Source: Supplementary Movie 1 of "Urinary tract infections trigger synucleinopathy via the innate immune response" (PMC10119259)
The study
The authors ask whether urinary tract infection and innate immune cells are connected to alpha-synuclein (aSyn) in multiple system atrophy. In this part they use human HL-60 cells differentiated into neutrophil-like granulocytes (dHL-60) and exposed to uropathogenic E. coli (UPEC), 10 bacteria per cell.

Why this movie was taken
It is cited for the image-analysis method used to score neutrophil extracellular traps (NETs). Lines used were wild type (no aSyn) and low or high aSyn-YFP; which is shown is not stated. The assay reads DAPI (extracellular DNA) and aSyn-YFP; the colours here are not explained. Three panels, probably: left, time-lapse with colour over a grey cell image; middle, black-and-white mask after colour thresholding; right, objects kept after contour detection, meant to retain NET-like events and exclude apoptotic cells. The inset plots a value against time, probably mean pixel value. Methods: 20x objective, 6 by 6 field, every 15 min for 400 min, played at 2 frames per second; whether this file follows that timing is unsure. No scale bar.

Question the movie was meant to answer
Can NET-like fluorescence be separated from other signal in the field, and how does it behave over time with bacteria present?

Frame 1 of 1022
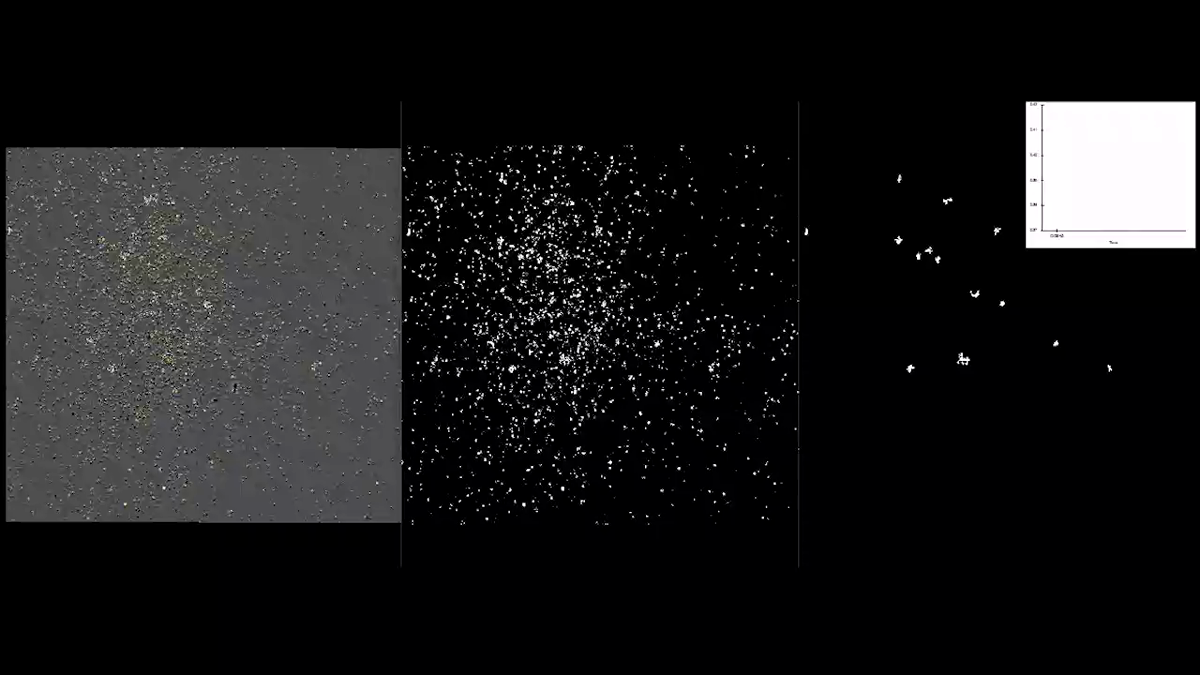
The cells are human HL-60 cells differentiated into neutrophil-like granulocytes, sharing the dish with uropathogenic E. coli at ten bacteria per cell. In neutrophils generally, bacteria sensed through surface receptors are engulfed and killed with oxidants and granule enzymes. Some cells instead form NETs: proteases such as elastase and histone citrullination loosen the chromatin, the nuclear and plasma membranes rupture, and DNA studded with antimicrobial proteins spreads out to trap bacteria, typically over hours. An apoptotic cell, by contrast, condenses its DNA into compact bodies. The assay exploits that difference, following extracellular DNA and, in the aSyn lines, whether aSyn-YFP is released with it; which signal is shown here is unclear.

At the start, the population looks mostly intact, with separate, compact cells scattered across the field and crowded in one region, where the fluorescence is also concentrated. The mask likewise holds mostly small, cell-sized spots rather than spread clouds. Many lie on outlying cells with no visible fluorescence, and brightness in the cell image predicts them better than fluorescence does, so the mask probably reports bright cells as well as labelled material. Only about a dozen irregular clusters pass the contour filter. With no trace yet plotted, these set a baseline: they could be early NETs, but clumped or already damaged cells seem at least as likely. Individual bacteria cannot be resolved at this scale, so contact and engulfment cannot be judged.

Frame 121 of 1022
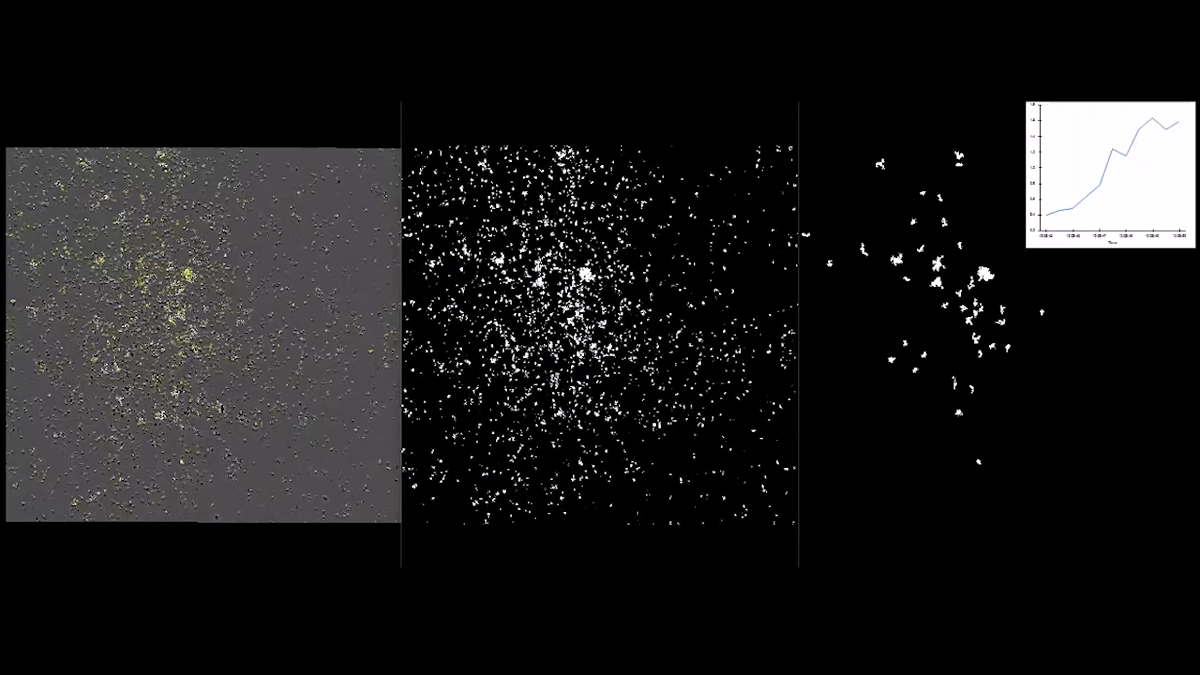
The granulocytes are gathering into multicellular clumps, and fluorescence rises with them. Retained objects increase from about a dozen to about forty, mostly where cells were already crowded, and some are now far larger than one cell. Total masked area grows by about a third while retained area grows about three and a half times, so concentration into clumps outpaces the general brightening. The trace climbs slowly, steepens as large clumps appear, then becomes uneven and rises more gradually. Eleven points are plotted, but the real time between steps is not certain.

Neutrophils elsewhere follow bacterial peptides and leukotriene B4 from activated or dying neighbours, which can amplify into swarming, and differentiated HL-60 cells also swarm in an LTB4-dependent way, though in smaller swarms than primary cells [PMC7804120]; this probably contributes here. NET release inside clumps is plausible, because extruded DNA can glue cells and bacteria together. But many clumps look like packed cell-sized spots, and the biggest last only a step or two in one place, suggesting loosely attached aggregates rather than anchored webs. The contour filter may therefore be counting aggregation as well as NETs, and without a confirmed signal, DNA release is not established.

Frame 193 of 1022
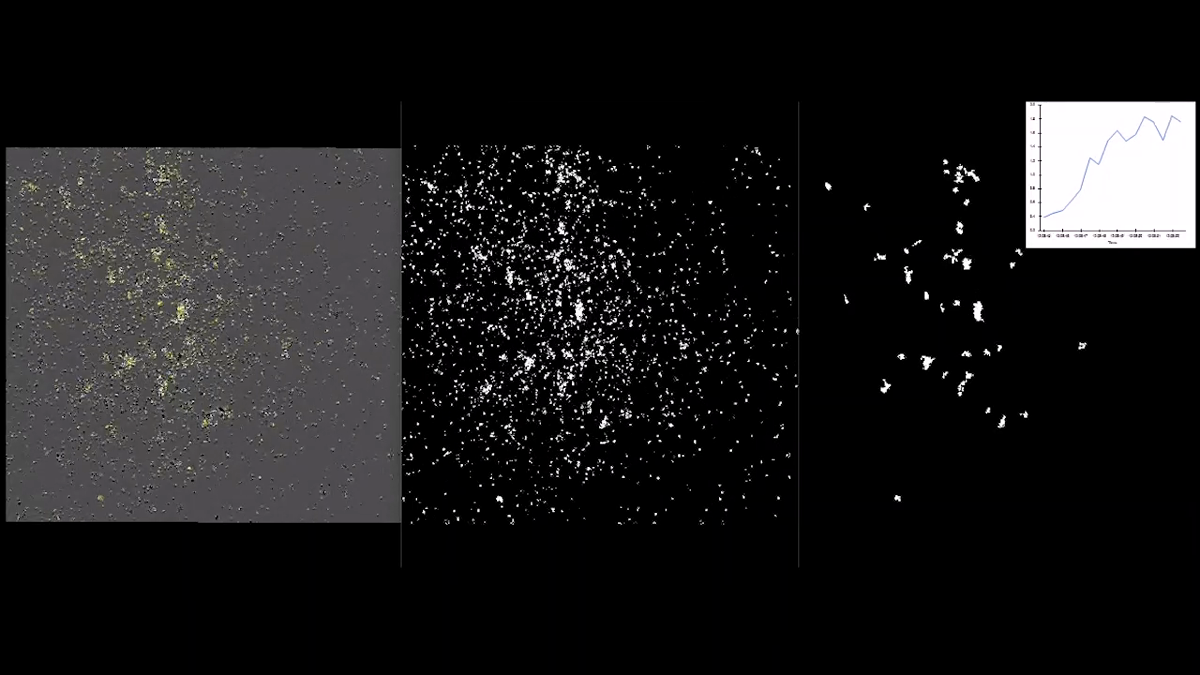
The granulocytes keep forming and breaking up clumps, but net gain has slowed. The trace now swings around a high level, with one dip of about a fifth that recovers within a step, and retained objects number about forty, no more than before.

Some large clumps now hold their place. The dominant one stayed put for several steps, split into two and then dispersed. A neighbour lasted about as long before fading, while a loose group nearby compacted into the largest object now present. New clusters also formed away from the original core, so aggregation is more spread out.

Brief residence followed by break-up suits swarm-like clusters whose attracting signals fade locally and arise elsewhere, though this is a guess. NETs usually persist for hours unless nucleases cut them, so dispersal argues against many stable webs. Clumps drifting out of focus could also cause losses, and the more durable sites could still contain DNA.

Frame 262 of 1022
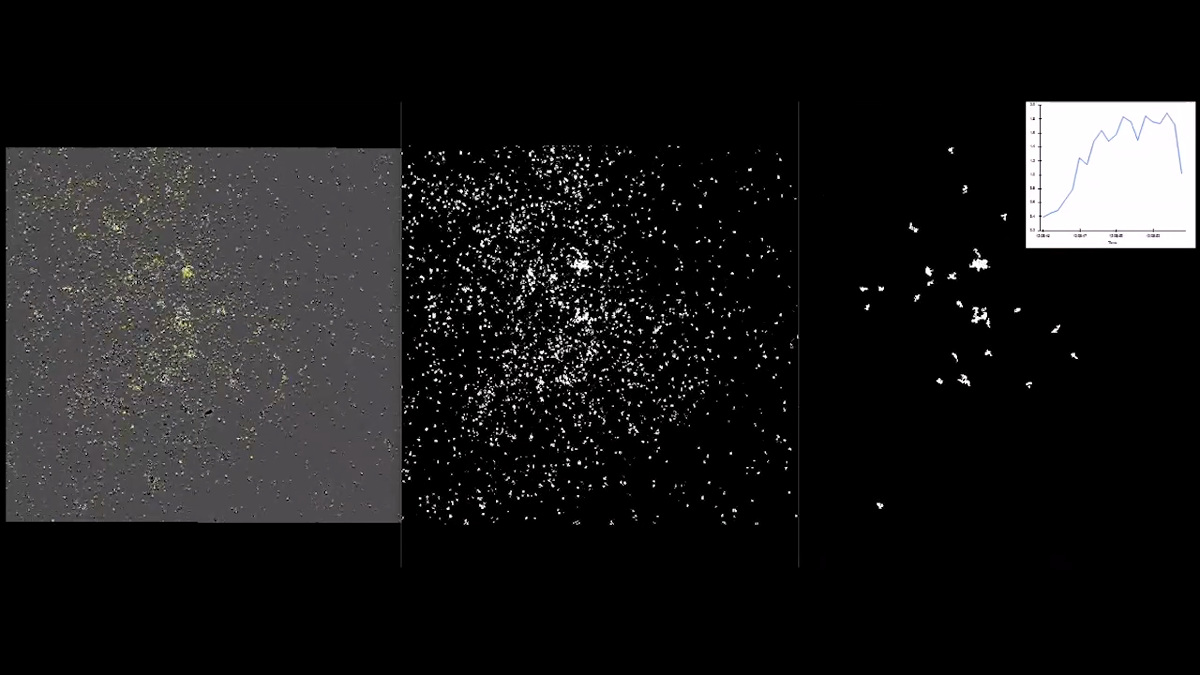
The granulocytes go from a clustered plateau to sudden, widespread dispersal. The trace first holds high, even reaching a slight new peak, while groups keep reshuffling, then dips and falls by about 40 percent in one step. Retained clusters drop from around forty to about twenty-six, yet cell-sized spots become slightly more numerous and the total masked area does not fall. The cells are therefore separating into groups too small for the filter rather than vanishing.

Two sites in the core resist. One cluster gathers over successive steps into a compact, bright clump that survives the drop. Near it, the formerly largest clump keeps its place but loosens into a ragged group. Persistence and brightening make the first the better NET candidate, though packed dying cells fit too.

In mouse neutrophils, receptor desensitization limits swarming by making cells ignore their own attractants [PMC9038224]; something similar may act here. A focus or illumination fault is unlikely, because the cell image stays equally sharp and bright across the step; a gentle fluid disturbance cannot be excluded. Either way, most of the earlier signal reflected reversible aggregation, not stable NETs.

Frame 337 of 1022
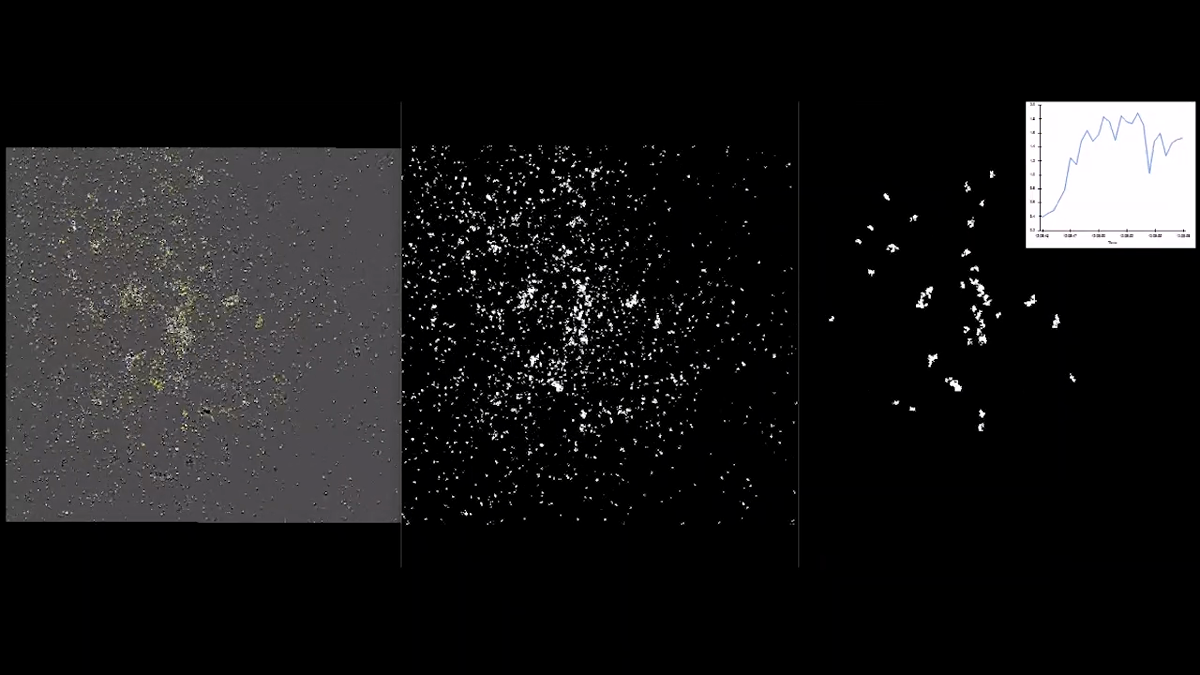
The granulocytes re-aggregate after the drop. The trace recovers most of its loss almost at once, dips briefly again, then levels off at roughly four-fifths of its peak, so the collapse was not a lasting end to clustering. So quick a return suits a passing local dispersal better than lasting receptor desensitization.

The compact clump that survived the drop, my NET candidate, soon loosened into separate spots. The ragged group beside it is the one that lasts, holding its place throughout while its outline keeps changing. Several other clumps come and go around it, including a dense one that appears late below the core and seems to shift or be replaced.

Meanwhile isolated cell-sized spots thin out in the mask, and masked area falls by about a quarter. The cells themselves are not lost: the cell image shows about as many as before, and retained clumps gain little. Weakening signal below the threshold therefore explains the gaps better than detachment or recruitment into clumps. A fixed site with changing edges suits cells trafficking through a sticky focus, perhaps of bacteria, dead cells or extruded DNA. Its granular texture still does not demonstrate a NET.

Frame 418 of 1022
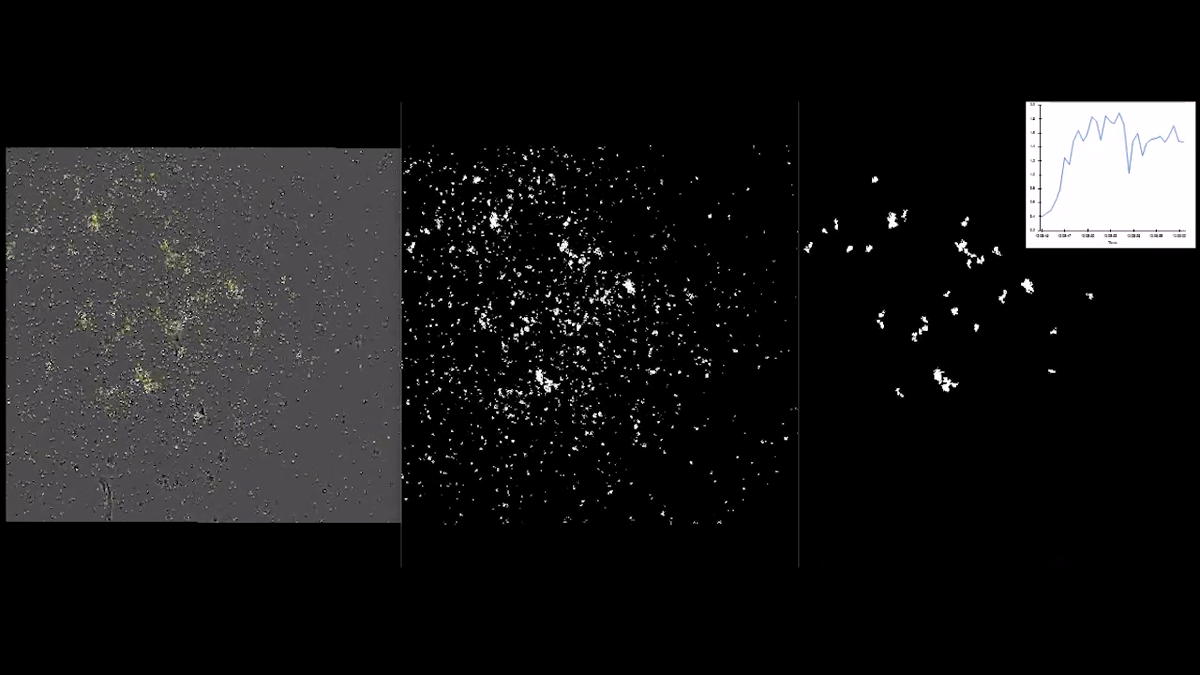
The granulocytes hold a steady overall level of clustering while its foci shift away from the original core. The trace stays near four-fifths of its peak, with one brief rise when several clumps are compact together. Meanwhile the ragged core group, which I had called lasting, condenses, breaks up, condenses again and is largely dispersed by now. Clumps on the far side of the core and toward the upper left gain mass. Isolated spots in the mask keep thinning, to about two-thirds of their number at the drop, although the cell image shows no fewer cells; the lone cells are probably dimming below the threshold rather than leaving.

The dense clump below the core is now the most durable site. It grows, splits into fragments for one step, then re-forms in place. Such quick reassembly suits mobile cells returning to a local attractant or sticky residue, probably bacteria or dead cells; a NET anchor is possible, but a brief focus change could also produce the gap.

With roughly thirty steps plotted before the film's midpoint, 15-minute spacing over 400 minutes cannot fit, so the real time between steps is unknown.

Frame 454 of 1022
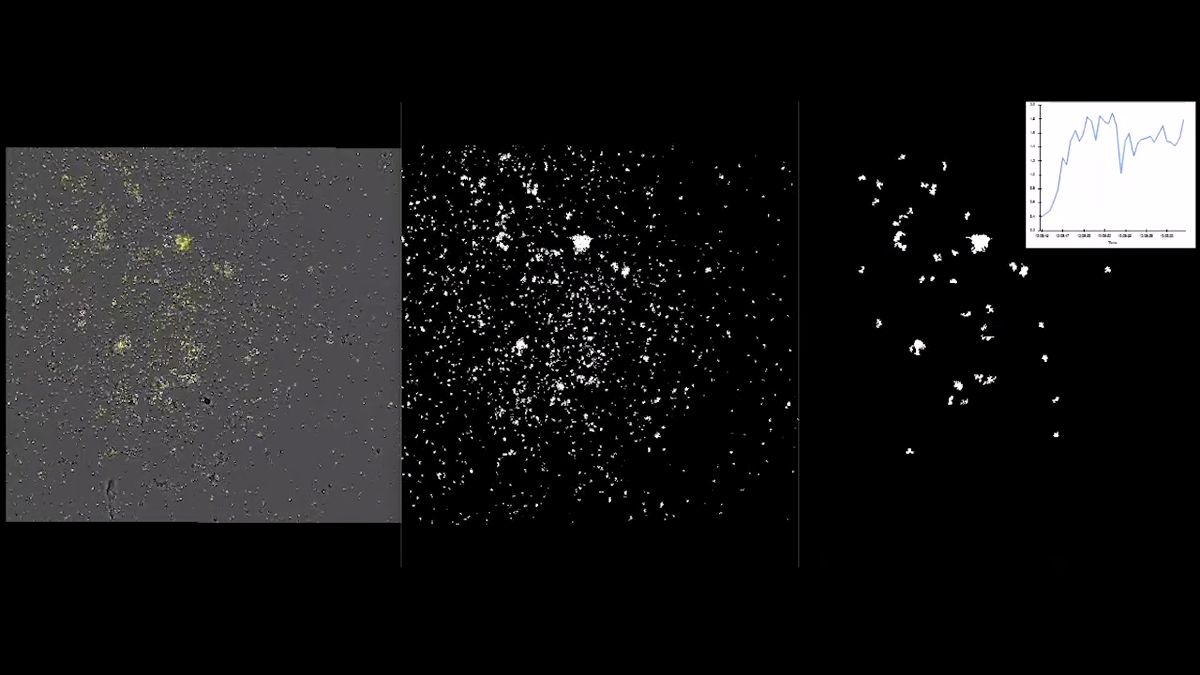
The granulocytes rapidly concentrate into a new focus while older ones come apart. The dense clump below the core, which I called most durable, fragments and disperses, weakening the case for a NET anchor there. The upper-left clump first tightens, then stretches and breaks into a loose arc. At the upper core, a small, compact group becomes the largest and brightest clump within one step, and the trace jumps from its plateau to near its earlier peak.

Small groups just below that site vanish as it grows, so rapid recruitment, as in swarming, is probable. Sudden DNA release could also brighten it: the fluorescence there is nearly continuous across many cell widths, with few separate cells visible inside. But NETs would have to persist, and tight packing would look the same at this scale.

Isolated spots recover only slightly in the mask, by about a tenth, and remain a quarter below their number at the drop, so most of their earlier thinning has lasted. A smaller clump on the far side of the core persists but shrinks, drifting by about its own width.

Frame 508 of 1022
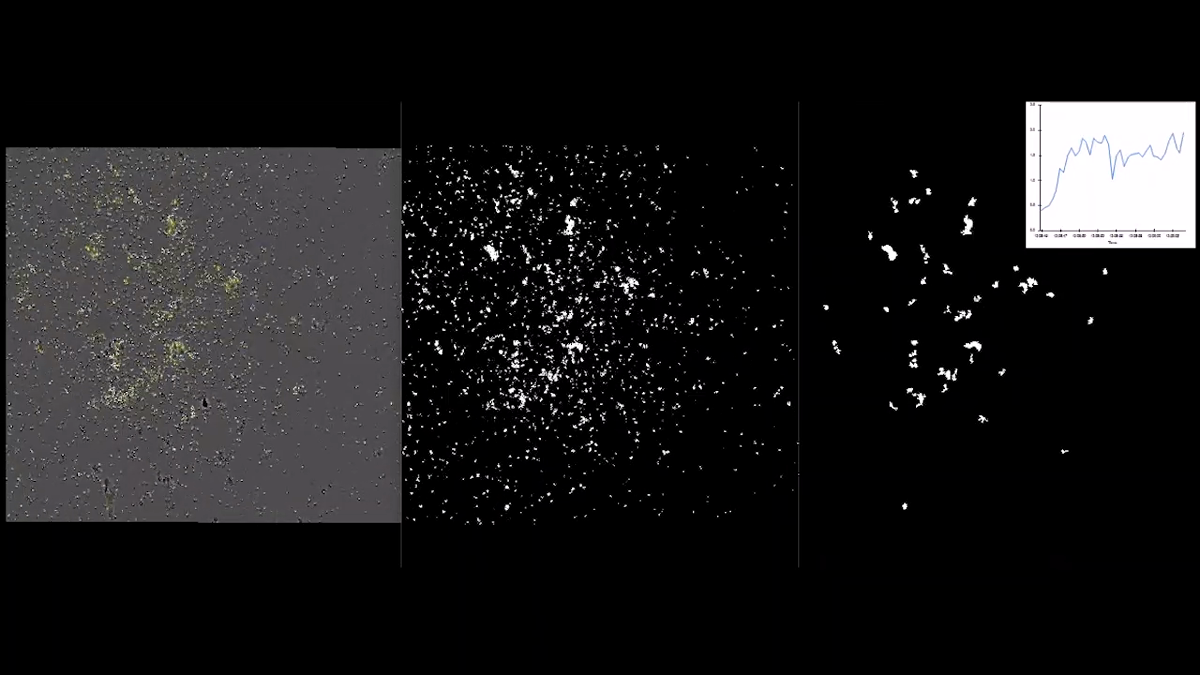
The granulocytes redistribute from one dominant focus into several smaller ones without losing overall clustering. The trace reaches about its earlier peak, dips by roughly a fifth and recovers (its vertical axis was rescaled, so the plateau only looks lower). It stays high even as the dominant upper-core clump spreads into a ragged group, so that clump was not what sustained the total signal.

The upper-core site partly persists: it tightens again, then narrows to a smaller elongated body. Meanwhile the loose upper-left arc re-condenses and becomes the largest clump. Both shift slightly, in different directions, while fixed marks on the dish stay put, which suggests moving aggregates rather than anchored webs. The compact clump at the lower left of the core disperses within one step, and another in the lower core forms and then loosens into an arc.

Cells probably leave foci and join others as local attractants wax and wane. Sticky DNA could help hold the two longer-lived sites, but NET release remains undemonstrated.

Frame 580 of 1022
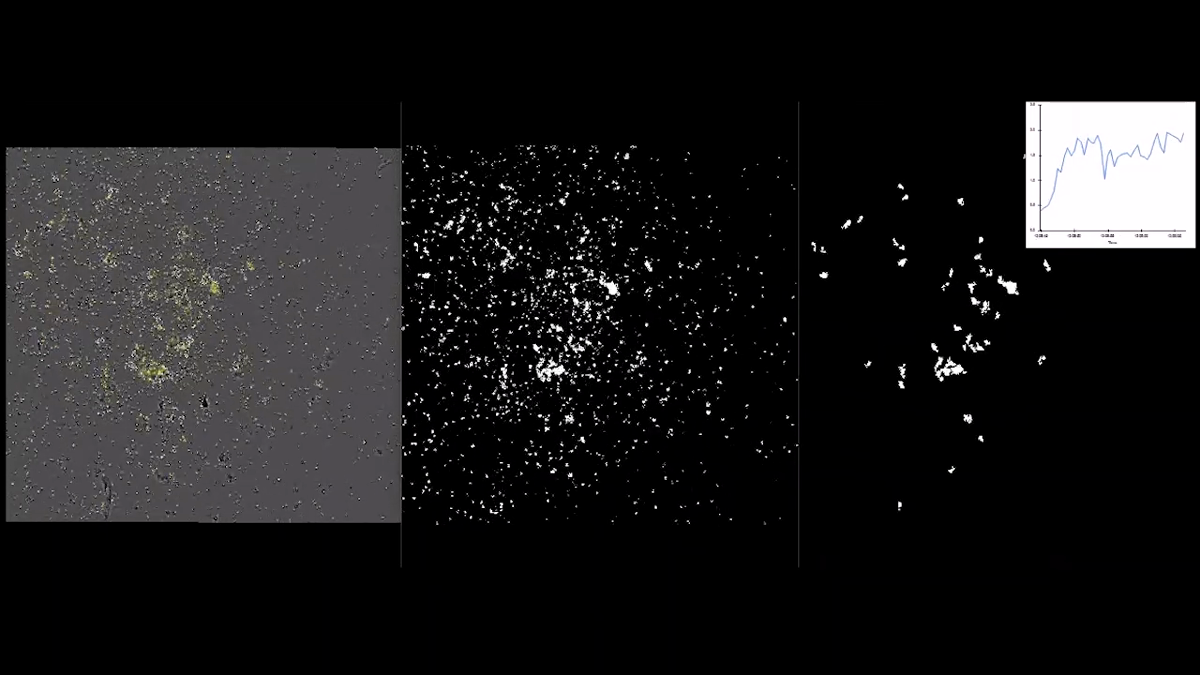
The granulocytes are drawing their clustering into two main foci within the core while the outlying ones dissolve. The upper-left clump breaks down within one step, and another above it forms and disperses just as quickly. The upper-core clump lasts longer as a ragged group, then shrinks to fragments. Meanwhile, scattered groups in the lower core join over successive steps into the largest clump, and the clump on the far side of the core condenses into a compact, bright body. The trace stays near or slightly above its earlier peak without deep dips, so signal is mainly being redistributed.

The stepwise lower-core growth fits recruitment, probably toward attractants from bacteria or activated neighbours. The far-side site matters more for the NET question: it has been noted across several intervals and has regrown despite its earlier shrinkage, so sticky DNA there is plausible. Yet its outline keeps changing and it tightens rather than spreads, which equally suits a compacting cell aggregate. The contour filter retains both foci without separating these possibilities.

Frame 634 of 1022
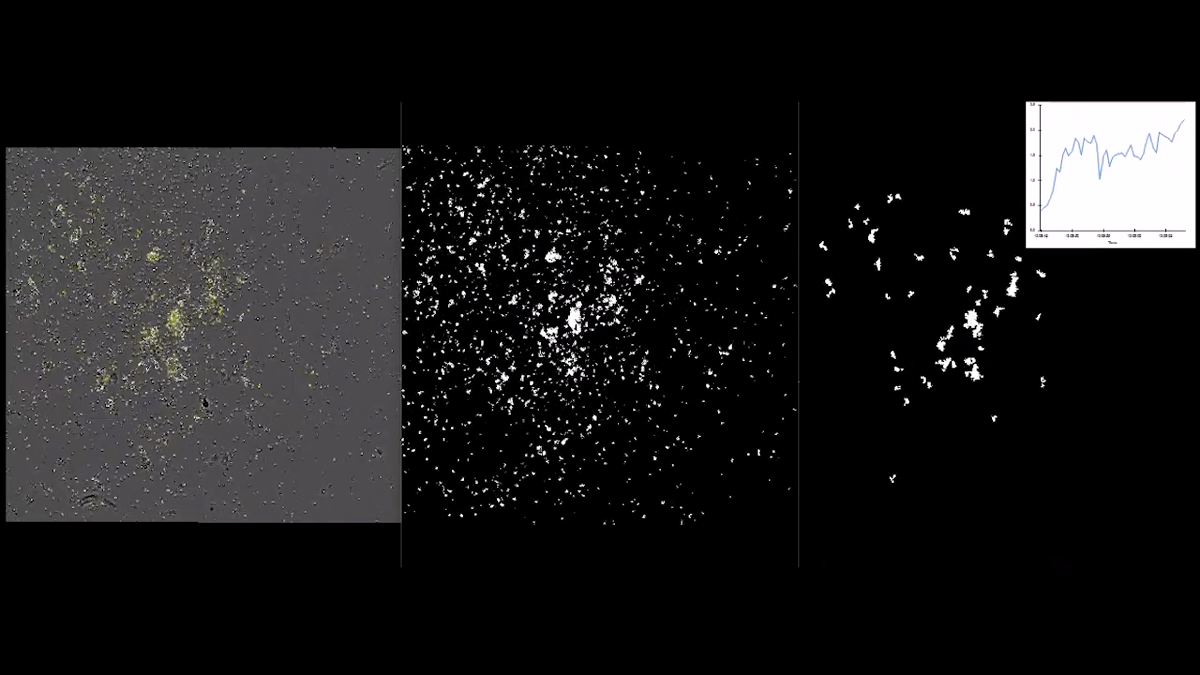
The granulocytes are shifting their clustering from the two foci I described into the middle of the core, while overall clustering reaches a new high. A small central group gathers and tightens over successive steps into the largest, densest clump. It re-forms close to the place where the ragged core group of earlier intervals had dispersed. The lower-core clump first condenses, then shrinks and breaks into scattered groups, and a compact clump appears above the core in the latest step. The trace climbs without a dip to about 14 percent above its previous peak, so this interval adds signal as well as moving it.

Stepwise growth between two declining foci suits cells leaving them for a local attractant, probably from bacteria or activated neighbours; the return to an old site suggests a residual cue or adhesion there, though cells are also crowded in this region. NET release could contribute to the rise, but the central clump tightens rather than spreading.

The far-side clump, my recent NET candidate, stretches and then loosens into separate spots, weakening its case. The contour panel lags the mask, so it still shows that site as compact and omits the newest clump.

